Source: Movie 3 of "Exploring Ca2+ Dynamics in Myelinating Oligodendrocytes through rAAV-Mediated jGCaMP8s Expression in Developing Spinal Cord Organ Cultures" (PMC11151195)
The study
The authors build a viral vector (AAV, Olig001 capsid) that puts the calcium sensor jGCaMP8s under the myelin basic protein promoter, meant to report calcium in myelinating oligodendrocytes. They use it in rat oligodendrocyte cultures and in mouse embryonic spinal cord slices, at different culture ages, with and without tetrodotoxin (TTX), which blocks action potentials.

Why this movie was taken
It is the slice recording at 14 days in vitro, infected 7 days earlier. Movies 3 and 4 share one caption: 3 is the infected slice, 4 is with TTX. The file is listed as Movie 3, so it is probably without TTX, but no label in the frames confirms this. Single grey panel, widefield fluorescence, 40x objective; brighter means more jGCaMP8s signal, so higher calcium or more sensor. The slice is perfused at room temperature. The methods give a 680 x 680 µm field and 0.5 to 2 s exposures; this file has no printed clock or scale bar, and its frame interval is not stated.

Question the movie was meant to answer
Does the calcium signal in these cells change over time, and if so where and how?

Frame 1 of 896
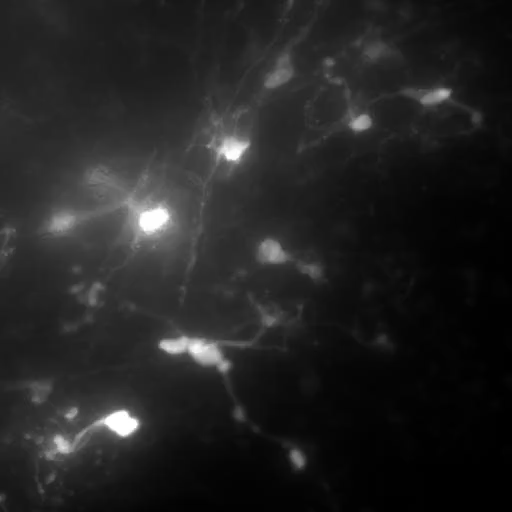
The infected cells in this spinal cord slice should be mostly oligodendrocyte-lineage cells, because the MBP promoter drives jGCaMP8s as they mature toward myelination. Such cells extend branched processes that sample axons and wrap some of them. In other preparations, calcium enters through membrane channels or leaves internal stores, sometimes in response to glutamate, ATP or axonal firing and sometimes without firing. In zebrafish, the pattern of sheath calcium transients is linked to whether a sheath grows or retracts. The recording asks whether calcium changes here, and whether in the whole cell or in local process domains; the TTX slice tests dependence on action potentials.

At the start, sensor-filled cells are sparse and varied. Several have a compact soma with fine branches, one sending a long, thin process away from its body, while others are elongated, with few processes bearing swellings. I see no clear array of parallel sheaths, so many may be premyelinating, though shape alone cannot prove identity, and the swellings could be varicosities, neighbouring cell bodies or signs of stress. Three somata far outshine the rest, which could mean high resting calcium or simply more sensor; only change over time can separate these. Their near-saturated signal could also hide further rises, making dimmer somata and processes the better reporters.

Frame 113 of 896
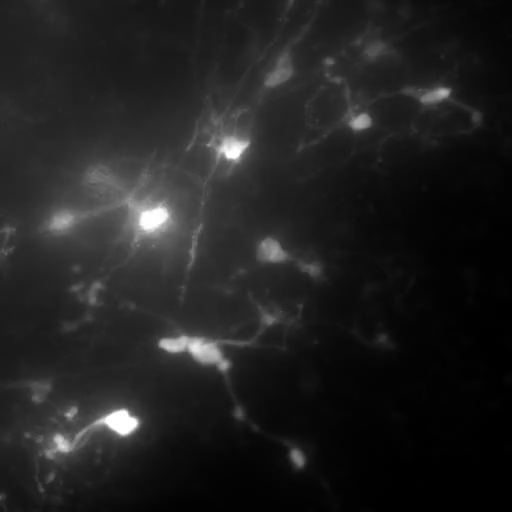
One process domain raised its calcium while most of the infected cells stayed steady. In the long, thin process leading away from a very bright soma, a stretch partway along starts to brighten near frame 55 and more than doubles its signal by about frame 75. It then falls, so that by frame 113 roughly 40% of the rise has gone. The far tip and the part nearer the soma change little, so this is a local rise rather than a wave sweeping the process. A short branch among the fine processes beside the same soma lights up slightly later, around frames 81 to 93, and is still raised at 113; its different timing suggests a second, separate domain. The near-saturated soma cannot show whether it took part.

A confined rise could come from calcium entry or store release in that stretch, with slow clearance. In cultured rat oligodendrocytes, local process transients occur without a somatic one and depend on store release and store-operated entry (PMC7438061). Neighbouring cells do not change with it, so a focus shift is unlikely. The swollen, elongated cells hold their shape, giving no sign of progressive damage so far. Nothing here identifies axonal firing as the trigger.

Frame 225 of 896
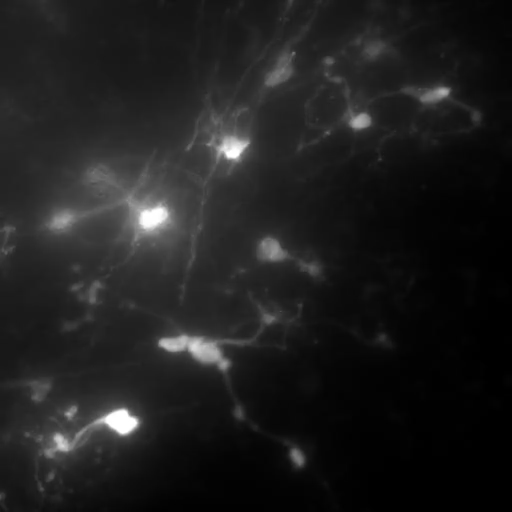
The process domain that raised its calcium is now recovering. In the long, thin process, the raised stretch loses most of its extra signal by about frame 135 and is back at its starting level by 225. It keeps its shape and fades in place, with no clear spread to the tip or soma. A rise and fall in a fixed stretch makes a lasting build-up of sensor unlikely and strengthens the case for a local calcium transient.

jGCaMP8s normally releases calcium within about a second, so a decline over tens of frames, if sampling is near the stated exposures, probably reflects prolonged entry or store release that tapers off, or slow clearance by pumps, slower still at room temperature. The short branch beside the same soma does not recover with it: it stays raised throughout, so the two domains are controlled separately.

Two tiny process sites on the upper cells also switch on abruptly. A spot on a process of the round upper-right cell lights up around frames 199 to 215, and the tip of the elongated cell near the top around 217; both stay bright at 225. Each is a single point appearing at its own time, which favours local calcium over a focus shift. Most somata dim slowly along with the whole field, as bleaching would produce.

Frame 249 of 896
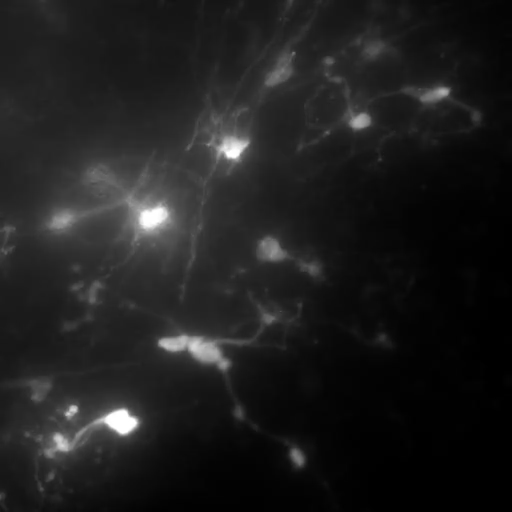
A second compartment has raised its calcium, this time abruptly. A small cluster of swellings, close to the branched end of the process from the very bright lower cell, is dim through frame 229, clearly brighter by 231 to 233 and strongest around 241, at nearly twice its earlier signal. By 249 about a quarter of that rise has gone. The neighbouring swellings and nearby somata hardly change, so a focus shift is an unlikely cause, and the jump is too fast for new sensor to accumulate.

The quick onset suggests channels or stores opened together within this small volume, and the slower fall suggests entry or release that tapers, or slow clearance. Its link to the bright cell is not visible. It could be that cell's process tips or another cell's, and the saturated soma cannot show whether it joined in. Nothing here shows whether axonal firing or local stress triggered it.

The long process that responded earlier stays near its recovered level, so the two events look independent. A faint, straight process nearby brightens modestly from about frame 233 to 237, overlapping the cluster's rise, though its signal is weak.

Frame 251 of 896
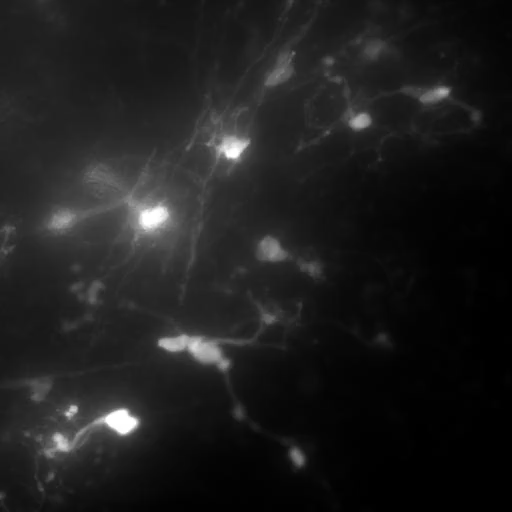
The cells show no convincing new calcium event across these two frames. The cluster of swellings that brightened abruptly holds about the same raised level. If sampling is near the stated exposures, this step spans only a few seconds at most, but that should still outlast the sensor's own decay, so calcium in those swellings probably remains high through continued entry or release, or slow clearance. Neighbouring swellings and the dimmer somata stay steady, so there is no sign of the signal spreading.

Thin processes below the very bright upper-left soma, and fine branches of cells elsewhere, look crisper all at once. Separate cells are unlikely to change together this way without their somata changing, so a refresh of image detail or slight focus shift explains it better than calcium. The added detail does suggest that this cell has more fine branches than were visible before. The faint straight process also looks sharper, which does not strengthen the earlier hint that its calcium was rising.

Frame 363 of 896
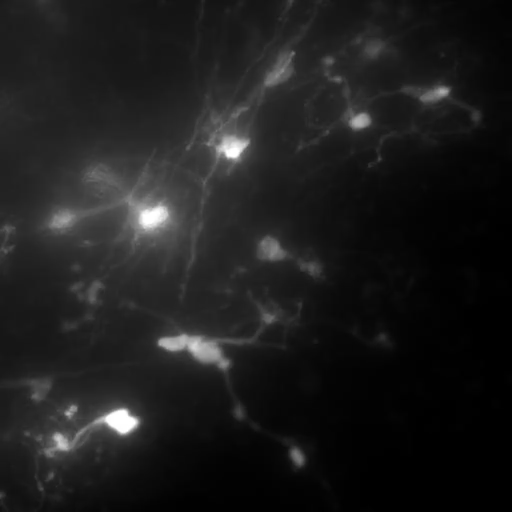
A long, thin process between the elongated cell near the top and the bright soma of the long process raises its calcium, while the cluster of swellings near the bright lower cell slowly clears. The process brightens along its visible length around frames 291 to 301, by roughly a third, and is still raised at 363. It runs across the elongated soma, so it could belong to that cell or to one crossing it; that soma also brightens slightly by about 340, but the overlying process may account for this.

The cluster fades steadily from frame 251 and by 363 has lost about three quarters of its rise. With the abrupt onset, this fits quick opening of channels or stores followed by tapering entry or slow clearance. The faint straight process nearby also fades, mostly by about frame 331, so it looks like a small transient that overlapped the cluster's, though nothing shows the two are connected.

A fine terminal branch of the upper-right cell strengthens gradually across the interval and is strongest near 363, without its soma changing. A thin process below the bright upper-left soma strengthens around 307 to 326, then weakens. The short branch beside the bright soma of the long process begins to dim after about 331. These different timings favour independent process domains over a shared, slice-wide drive. The cause remains unknown.

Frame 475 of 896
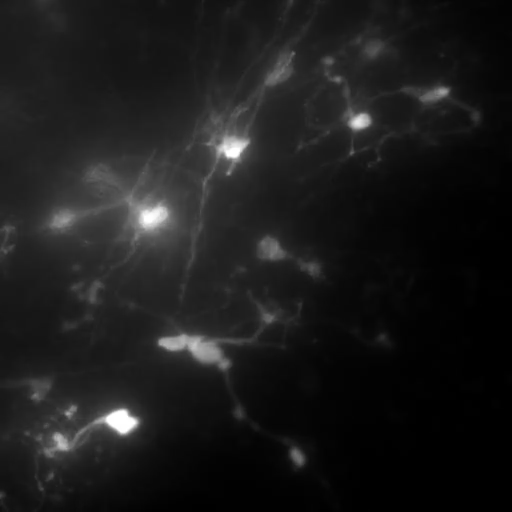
The round upper-right cell raises calcium in its soma as well as in its processes, the first clear somatic rise in the movie. Its soma holds steady until about frame 385, then climbs continuously and is about 25% brighter by 475, still rising, while other dim somata slowly lose signal. Its shape does not change, so calcium rather than focus explains it best. A short process below the soma, barely visible at 363, lights up along its length from about 381 to 395, just as the soma starts to climb, and is only slightly weaker by 475. The process brightens in place, so calcium rising in existing structure is likelier than outgrowth. The soma and process probably share one response, but the movie cannot show which led.

Elsewhere the domains keep their own schedules. A short, stubby branch just below the bright soma of the long process jumps between frames 411 and 419, dips, and is brighter still at 475. The different branch beside that soma that lit up near the start has faded. The adjoining part of the long process strengthens modestly. The thin process reaching from the elongated upper cell stays raised until about 460, then recovers. Another process below the bright upper-left soma brightens briefly around 393 to 420. These opposite changes favour local entry or store release; the trigger remains unknown.

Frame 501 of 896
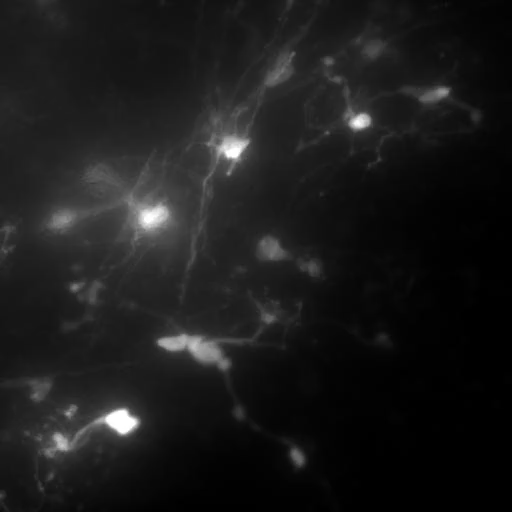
A small swelling among those below the bright upper-left soma abruptly raises its calcium. It is dim through frame 479, more than doubles by 487 and stays raised through 501, while the larger swelling beside it and that soma do not rise with it. The swelling keeps its place, and sensor build-up would be too slow to explain the rise. A local opening of channels or stores, with entry or release continuing, fits best. The swelling lies near the end of this soma's thin process, but its parent cell is uncertain.

The round upper-right soma keeps climbing, to about a third above its level before the rise, while its short process clears between about frames 475 and 493. Soma and process therefore part company: calcium in the process falls while calcium in the cell body still rises.

A spot on the inner part of the long process brightens from about frame 479 to 485, and a tiny site at the branched end of the elongated cell's process from 489 to 499, both before the image sharpens at 501. A strand beside the long process and other fine branches become crisper together only at 501, so I read those as refreshed image detail rather than a shared calcium event. The triggers remain unknown.

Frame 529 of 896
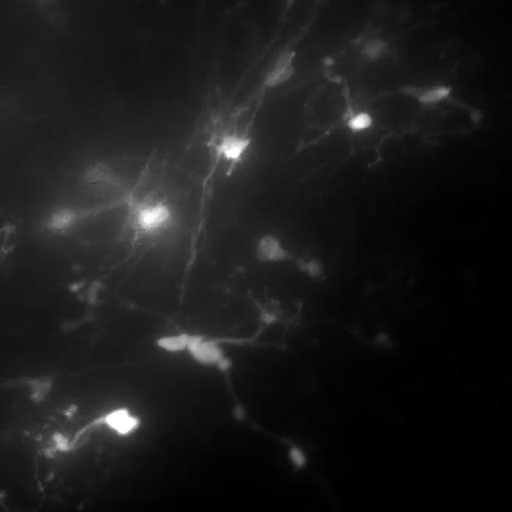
The round upper-right soma keeps raising its calcium while most process domains stay quiet. By frame 529 it is about 40% brighter than before its rise began, although its short process stays dim and neighbouring somata do not follow. A cell-body rise this slow could come from sustained entry or store release outpacing the pumps, and it shows that these cells are not limited to signals in fine processes.

The small swelling below the bright upper-left soma has weakened slightly since frame 501 but remains far above its earlier level, so its calcium is probably clearing slowly while some entry or release continues. The inner part of the long process holds the modest rise it gained just before 501. The strand beside it also remains visible at 529, so it may be a real side process with slightly raised calcium, though it appeared together with refreshed image detail. The stubby branch below the soma of the long process stays raised.

No new process clearly switches on here. The process signals thus look intermittent, rather than driven by a steady rhythm across the slice.

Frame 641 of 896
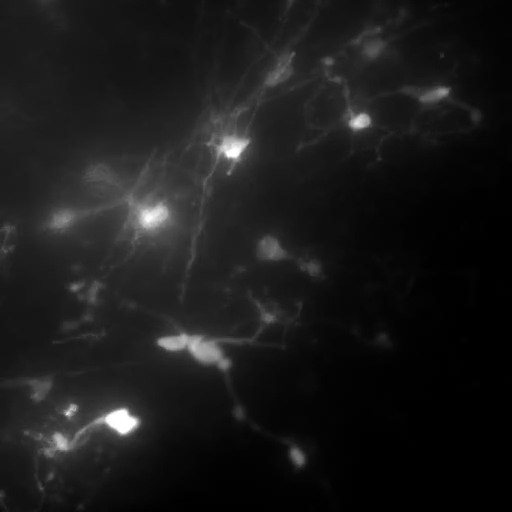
Several domains raise calcium in turn while the round upper-right soma begins to recover. That soma peaks near frame 535, over 40% above its level before the rise, then loses more than half of the increase by 641 in a slow, whole-soma transient.

A thin, previously almost invisible process segment lies just below the swellings under the bright upper-left soma. It emerges by about frames 557 to 569, is strongest around 605 to 625 and is barely weaker at 641. Its whole visible length brightens in place while the swellings and nearby somata do not, so entry or store release along an existing process is likelier than outgrowth or focus. It could be a developing sheath or a bare process; its parent cell is not visible.

The cluster of swellings near the bright lower cell responds a second time. It had returned to its starting level, begins to rise near 597 and is about 60% brighter at 641. Its onset takes tens of frames rather than the few of its first response, so the same compartment can be activated again but not always in the same way.

A strand beside the dim upper-right soma strengthens almost threefold from about 565 to 611, and a fine process near the elongated cell at the top briefly from about 597. The staggered timing again fits separately regulated domains, although the trigger remains unknown.

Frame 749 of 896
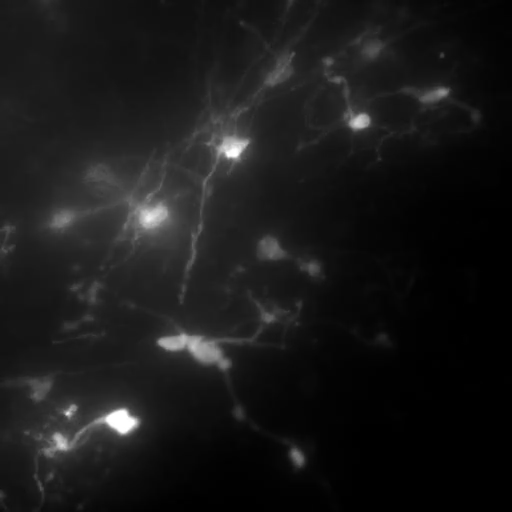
Two neighbouring cells raise calcium in their processes, this time over longer stretches than before. A thin process running upward from the very bright upper-left soma, or from a cell overlapping it, brightens first beside the soma around frame 669. At about 693 to 697 its whole visible length jumps together, including a fainter stretch on the soma's other side. It dips, rises again near 731 and is fading by 749. The near-simultaneous jump argues against slow outward spread, although a wave faster than the sampling would look the same.

The long process of the other bright cell responds again. Its outer half rises slightly around 670, the tip follows at 689 to 697, the outer half strongly at 705 to 719, and the part nearest the soma only by 741 to 749. The domain is therefore reusable, and this response eventually covers more of the process, reaching the soma end last. The stubby branch below that soma dims between 721 and 749.

A swelling beside the dim central soma brightens by about half from 693 to 707, sags by 741 and starts up again. The cluster near the bright lower cell partly clears, then rises modestly again near 735. The small swelling below the upper-left soma drops mainly at 649 to 657, the segment beneath it weakens, and the round upper-right soma keeps recovering, all consistent with clearance. The trigger remains unknown.

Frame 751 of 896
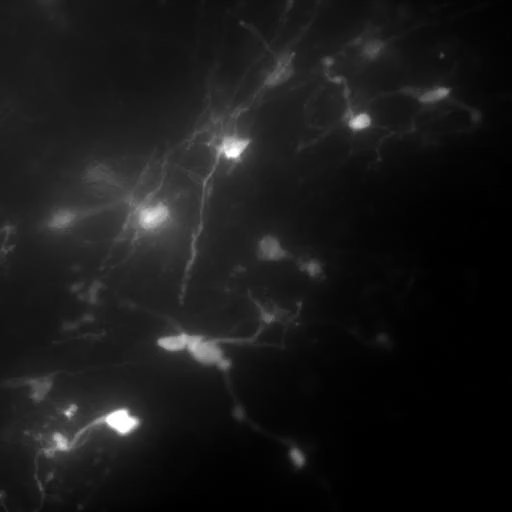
The infected cells show no convincing new calcium event across these two frames. The long process that responded again stays raised along most of its length, from near its soma to its tip. If sampling is near the stated exposures, this step lasts only a few seconds at most, so the steady level fits continued entry or store release, or slow clearance. The process running upward beside the bright upper-left soma looks a little weaker, in line with the fading already under way, but the difference is too small to time its recovery.

A faint strand meeting the long process at its bend, and fine branches of several separate cells, change in sharpness together while the dimmer somata hold steady. The same shift came at frames 251 and 501, and so regular a spacing points to refreshed image detail rather than calcium. The strand could be a side branch or another cell's process crossing there.

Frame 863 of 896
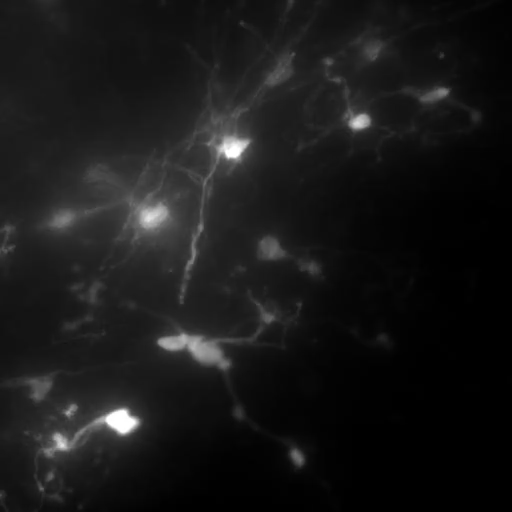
The cell with the long process raises calcium in several of its branches. The long process stays raised throughout, and from about frame 849 its outer half and tip climb again, still rising at 863. The strand joining it at the bend strengthens further by about 771 without a matching change elsewhere, so part of its brightening is probably calcium in a side branch. That cell's bright soma also gains signal, by about 7% from 751 to 863, while the field as a whole fades; its core is partly saturated, so the true rise could be larger, and the soma may share this response.

A thin process running upward from near this soma emerges from about 763, is strongest near 815 and loses its outer part by about 841; a different side branch then lights up by 851 and is clear at 863. Both brighten in place, favouring calcium in existing processes, switching on one after the other, over outgrowth.

A stretch beside the dim soma at the left brightens by about 845 and largely fades by 863, a briefer local event. The swelling beside the dim central soma peaks a second time around 757 to 765 and recovers by 795. The round upper-right soma shows a small second bump near 771 to 775. The upward process beside the bright upper-left soma and the cluster near the bright lower cell both return to about their earlier levels, consistent with clearance. The trigger remains unknown.

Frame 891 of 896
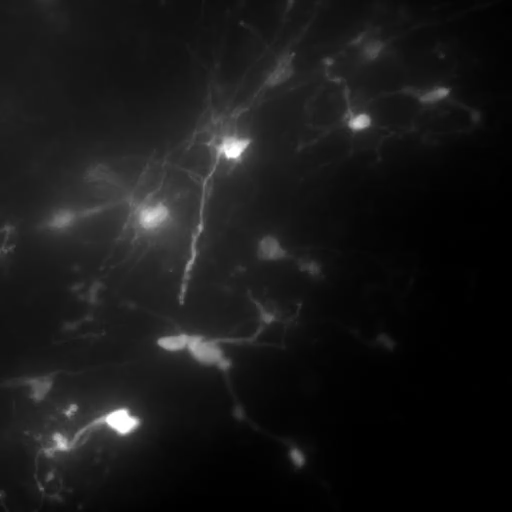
The long process reaches its strongest calcium signal of the recording as the movie nears its end, while a branch running upward from near the same soma clears. The outer half of the long process climbs further until about frame 871 and holds there, brighter than in either earlier rise, and its tip gains even more in proportion. The side branch that was clear at 863 is fainter by 891. One branch falls while another rises, so the branches are probably controlled separately even within a single cell, which fits local entry, store release or pumping in each.

A dim body far to the right, at the end of a thin curved process, starts to brighten abruptly at frame 889 and is about a quarter brighter by 891, so the recording stops too soon to show its recovery. A short segment beside the dim upper-right soma strengthens slightly from about 883, and an isolated speck above the elongated cell fades; both are small enough for focus to explain.

Across the movie, calcium probably does change, mainly in process domains that rise and recover on their own schedules, some repeatedly, and clearly in one soma. Whether axonal firing drives them needs the TTX comparison.

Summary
Sparse, sensor-filled cells, probably oligodendrocyte-lineage, change calcium mainly in individual processes, and at least one also in its soma. The sensor brightens when calcium enters or leaves stores, and dims as pumps clear it. The long process of one bright cell brightens in one stretch from about frame 55, peaks near 75 and recovers by about 225. A cluster of swellings near the bright lower cell jumps between frames 229 and 241, fades through 475, then rises again more slowly from 597 to 645. The round upper-right soma climbs from about 385, peaks near 535 over 40% brighter, and largely recovers; its short process is raised only from about 385 to 490. A thin process reaching from the elongated upper cell is raised around 300 to 460. A small swelling rises at 479 to 487, and a barely visible segment peaks around 605 to 625. A process beside the bright upper-left soma jumps along its length near 695. The long process responds again from about 690, tip and outer half before the soma end, and is brightest from about 871 to the end. Most other somata show only the slow dimming of the whole field, probably bleaching. Processes thus seem to regulate calcium partly independently, probably through local entry, release and clearance.

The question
Partly answered. Calcium probably changes over time, mostly in processes and small swellings, with staggered rises and slow recoveries, and clearly in one soma. The strongest evidence is the swelling cluster's two rises, the long process's rise, recovery and second response (55 to 225, then about 690 to the end), and the round soma's slow transient; neighbours that do not follow argue against focus alone. Fainter changes are less certain, and the sharpening of many cells at exactly 251, 501 and 751 is image refresh. Near-saturated somata could hide responses. Without a stated frame interval, durations remain unknown. This movie alone cannot show whether axonal firing drives these signals, nor prove cell identity. The companion recording captioned as TTX shows the same field, and process sites, swellings and some somata still rise and fall there, so action potentials are probably not required for every event. Whether firing changes their rate is not settled by two recordings. In cultured rat oligodendrocytes, local process transients arise without neurons (PMC7438061), while the role of firing in mouse sheaths is debated (PMC10767123).

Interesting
1. The long process responds twice, locally first, then over most of its length, with the tip and outer half rising before the soma end. This could mean a reusable domain whose spread grows as stores fill or inputs recruit more sites. The swelling cluster also responds twice, abruptly then slowly. Repetition is well supported; mechanism is a guess. Test with longer recordings, store depletion and calcium-free medium.

2. The round upper-right soma and its short process begin to rise almost together, but the process clears by about 493 while the soma climbs until about 535. The soma could integrate inputs from several processes, or have its own entry and slower clearance. The different time courses are clear; the cause is uncertain. Test by imaging soma and processes faster, with store-operated entry blocked.

3. Some processes become visible only when signalling. The segment under the upper-left swellings emerges around 557 to 569, and an upward process and then a side branch near the bright central soma appear between about 763 and 863. Cells may have more branches than resting signal shows, though focus or outgrowth could contribute. I am moderately sure for the segment and less sure for the branches. Test with a membrane label, MBP staining and z-stacks.

